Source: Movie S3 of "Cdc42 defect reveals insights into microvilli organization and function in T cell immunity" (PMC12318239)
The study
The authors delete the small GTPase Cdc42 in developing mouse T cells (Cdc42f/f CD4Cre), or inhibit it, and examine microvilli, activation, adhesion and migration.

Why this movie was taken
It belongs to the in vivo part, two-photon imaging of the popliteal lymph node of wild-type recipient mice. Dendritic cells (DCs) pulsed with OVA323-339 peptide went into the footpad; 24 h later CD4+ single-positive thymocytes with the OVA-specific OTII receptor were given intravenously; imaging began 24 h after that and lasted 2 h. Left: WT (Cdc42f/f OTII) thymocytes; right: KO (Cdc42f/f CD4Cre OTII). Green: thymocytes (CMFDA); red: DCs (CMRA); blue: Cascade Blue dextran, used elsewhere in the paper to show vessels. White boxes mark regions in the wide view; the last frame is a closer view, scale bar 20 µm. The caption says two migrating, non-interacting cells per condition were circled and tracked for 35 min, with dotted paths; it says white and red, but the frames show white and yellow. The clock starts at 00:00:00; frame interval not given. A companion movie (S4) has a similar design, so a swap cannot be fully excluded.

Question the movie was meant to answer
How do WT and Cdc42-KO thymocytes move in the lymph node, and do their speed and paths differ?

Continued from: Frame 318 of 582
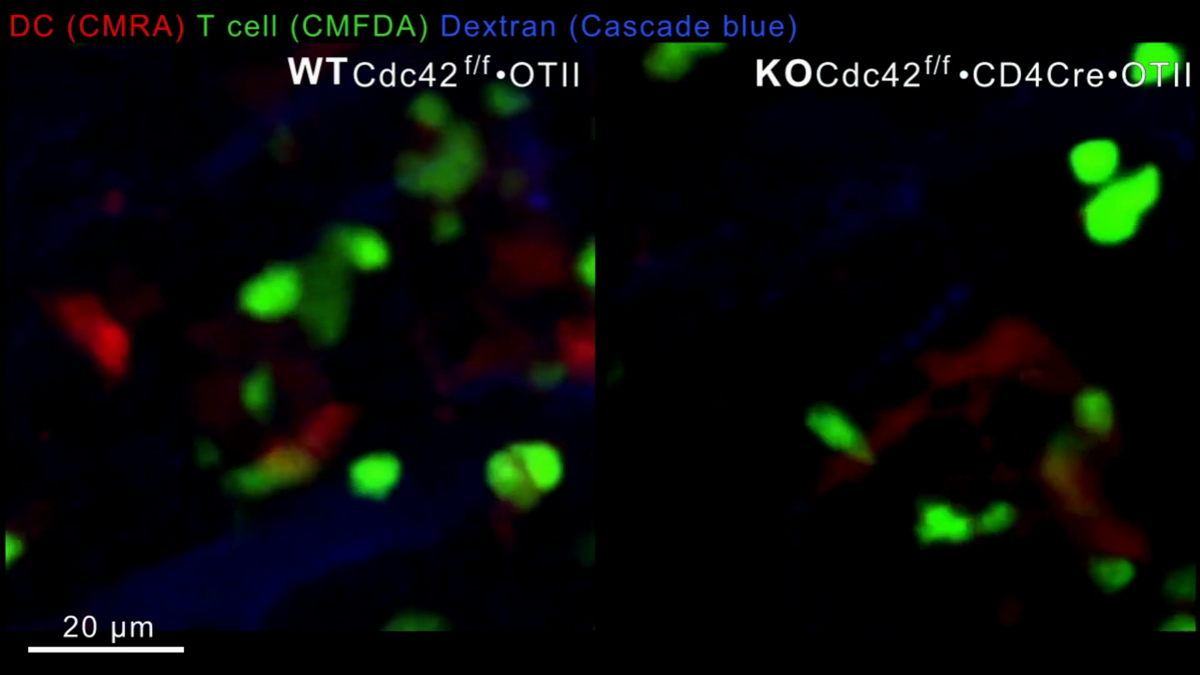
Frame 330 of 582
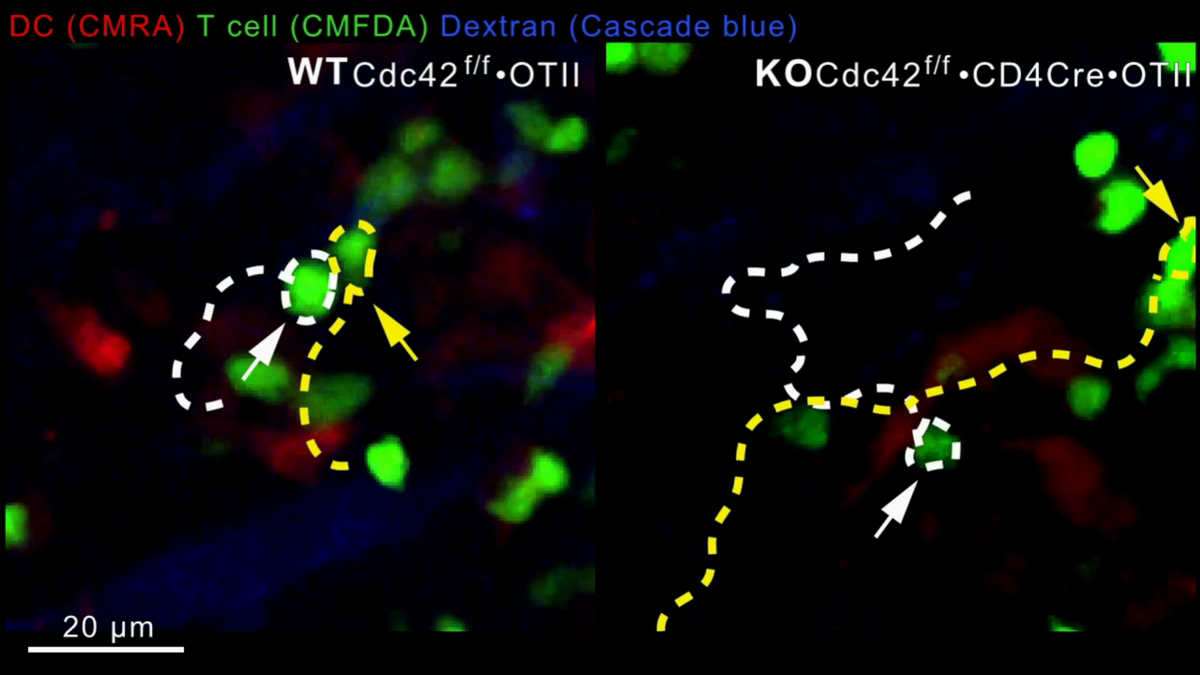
The completed tracks compare single cells directly, and the chosen Cdc42-deficient thymocytes travel farther. The drawn KO paths are about 75 and 98 µm, against roughly 30 µm for each WT path. The cells match the wide view from about 14:30 to 44:30 for WT and 24:00 to 54:00 for KO, so each track spans about 30 min rather than the stated 35. That gives about 1 µm/min for both WT cells, 2.5 for one KO cell and nearly 4 for the other, which was in view for only about 26 min. Straightness does not separate the genotypes: one KO cell winds and the other crosses the field, ending about 80 µm away. Cdc42 is therefore dispensable for crawling, and its loss may release cells by weakening adhesion or retention on DCs, or by leaving more Rac-driven protrusion. Both KO cells and one WT cell had overlapped a DC, so antigen may have slowed any of them.

Meanwhile, KO thymocytes string along the DC branch and separate within moments. A bright cell clears the stationary pair on its far side and bends back to where the second KO track ends, so it is probably the tracked cell; the dotted path runs below this route and is only approximate. A dim WT cell slips past its neighbour, about 15 µm, to a cluster, so WT cells also move freely; the WT pair flanking a small DC stays together.

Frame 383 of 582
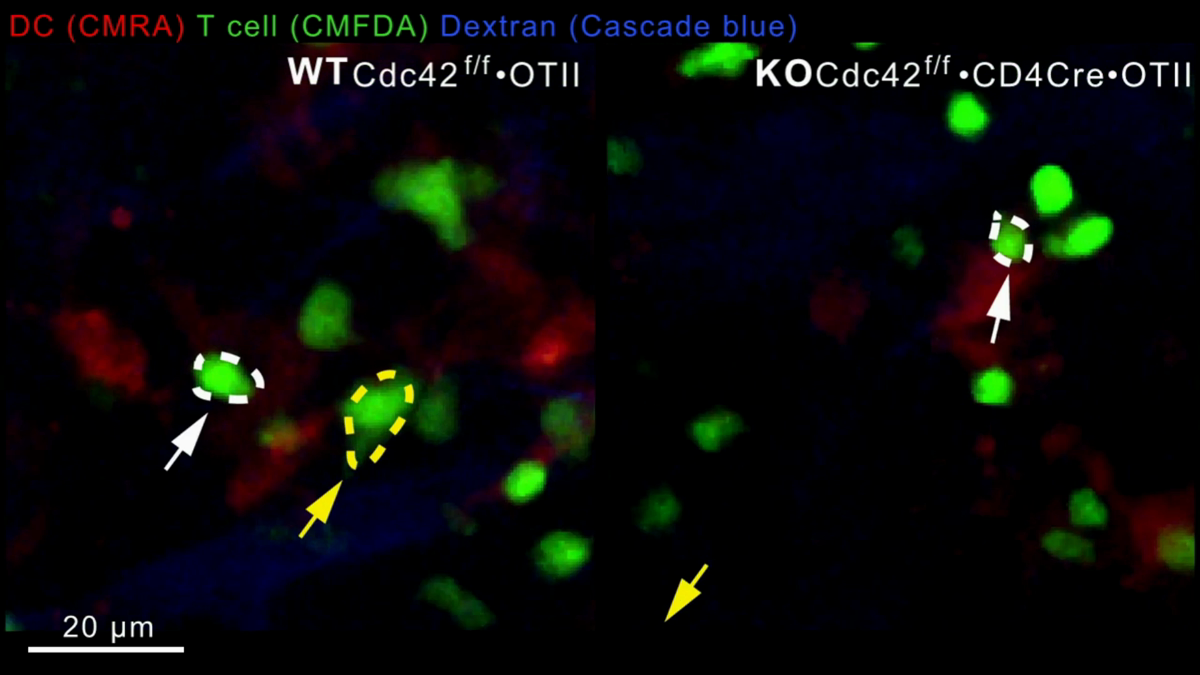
The system has not moved forward here. The view holds the finished paths, then returns to the starting arrangement, with a tapered WT thymocyte and a KO thymocyte on the upper edge of the dendritic cell (DC). The apparent jumps are a rewind, so no crawling should be read into them.

Setting start against finish refines the comparison. The WT cells end about 16 and 21 µm from where they began. The KO cell that starts on the DC ends roughly 28 µm away after a winding path, while the other, not visible at its starting arrow, crosses about 80 µm. The first KO cell starts and ends next to a DC yet covers a long path between, consistent with brief contacts that do not hold it. Its dotted path begins about 8 µm from the ringed cell, so my path lengths are approximate.

The bright KO pair ends only about 6 µm away, so Cdc42-deficient cells vary widely in motility, and two selected movers cannot represent the population.

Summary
Peptide-loaded dendritic cells (DCs) retain some OTII thymocytes in the lymph node while others crawl between them, probably by actin-driven protrusion and myosin-driven rear contraction. From 00:00 to 01:04:30 both genotypes showed retention and movement. One KO cell stayed by a large DC through about 30 min. A KO cluster above the box dispersed at 18:30–23:00 and the T cell area there later fell to about a third or less, while a WT gathering around a dim DC persisted to the end. A second KO clump tightened by 54:00 and held, and WT cells overlapped a bright DC at about 18:00–27:00 and again from 62:00.

The close view (from frame 195) is not new time. It replays the boxes at higher magnification, from about 14:30 to 44:30 for WT and 24:00 to 54:00 for KO. Both genotypes completed crawling cycles: extending a front, moving the body into it and retracting the rear (frames 268–273). A KO thymocyte reached a DC arm, crossed it, left (frames 288–310) and probably slid past a still pair. The paths appear at frame 330, and frames 383–582 repeat the close view.

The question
Largely answered for this field. Both genotypes crawl, so Cdc42 is not required for it, and KO cells move faster on average. Tracking all detectable thymocytes in the wide view gives a median of about 1.75 µm/min for KO against 1.15 for WT over one-minute steps, and 36% against 15% of track segments average above 2 µm/min. The difference is present from the first 16 min and is larger near DCs, where typical five-minute displacement is about 5 µm for KO and 3 µm for WT. Away from DCs it narrows to about 6 and 4.5 µm, so weaker retention by DCs probably explains part of it. The four circled cells agree: KO paths of about 75 and 98 µm against 30 µm for each WT cell, over about 30 min of clock time rather than 35, or roughly 2.5 and nearly 4 against 1 µm/min. Straightness shows no consistent difference. Both genotypes are far slower than the roughly 13 µm/min of naive CD4+ T cells in popliteal nodes (PMC8458560). The limits are one field per genotype, projection in two dimensions, tracks broken into segments, and no difference among the dimmest cells. Differing DCs could also contribute.

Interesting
One KO cell tracked as non-interacting had overlapped a DC for about 9 min (16:30–25:30) before crawling away, and the other crossed a DC arm in about 5 min (frames 291–307). In other work, nearly all OT-II contacts with DCs carrying saturating peptide lasted longer than 5 min (PMC6682365). Cdc42 loss might therefore shorten contacts rather than prevent them, although passage at another depth could explain the overlap. I am confident of the overlap, less of true contact. Test by comparing dwell times and calcium signals in WT and KO cells, using DCs with and without peptide.

DC arms often make or break contacts while the thymocyte barely moves (frames 260–288). DCs may thus set contact duration as much as T cells do. I am confident of the movement, less of its effect. Test by membrane-labelled 3D imaging, with DC protrusion inhibited selectively.

Two neighbouring KO thymocytes stayed almost still, often without visible DC contact (about 20–64 min; frames 195–310), while others crawled nearby. They may adhere to unseen stroma or each other, touch unlabelled antigen-presenting cells, or be intrinsically slow. I am fairly sure of the stalling, not the cause. Test by labelling stroma, blocking LFA-1 and confirming Cdc42 deletion cell by cell.

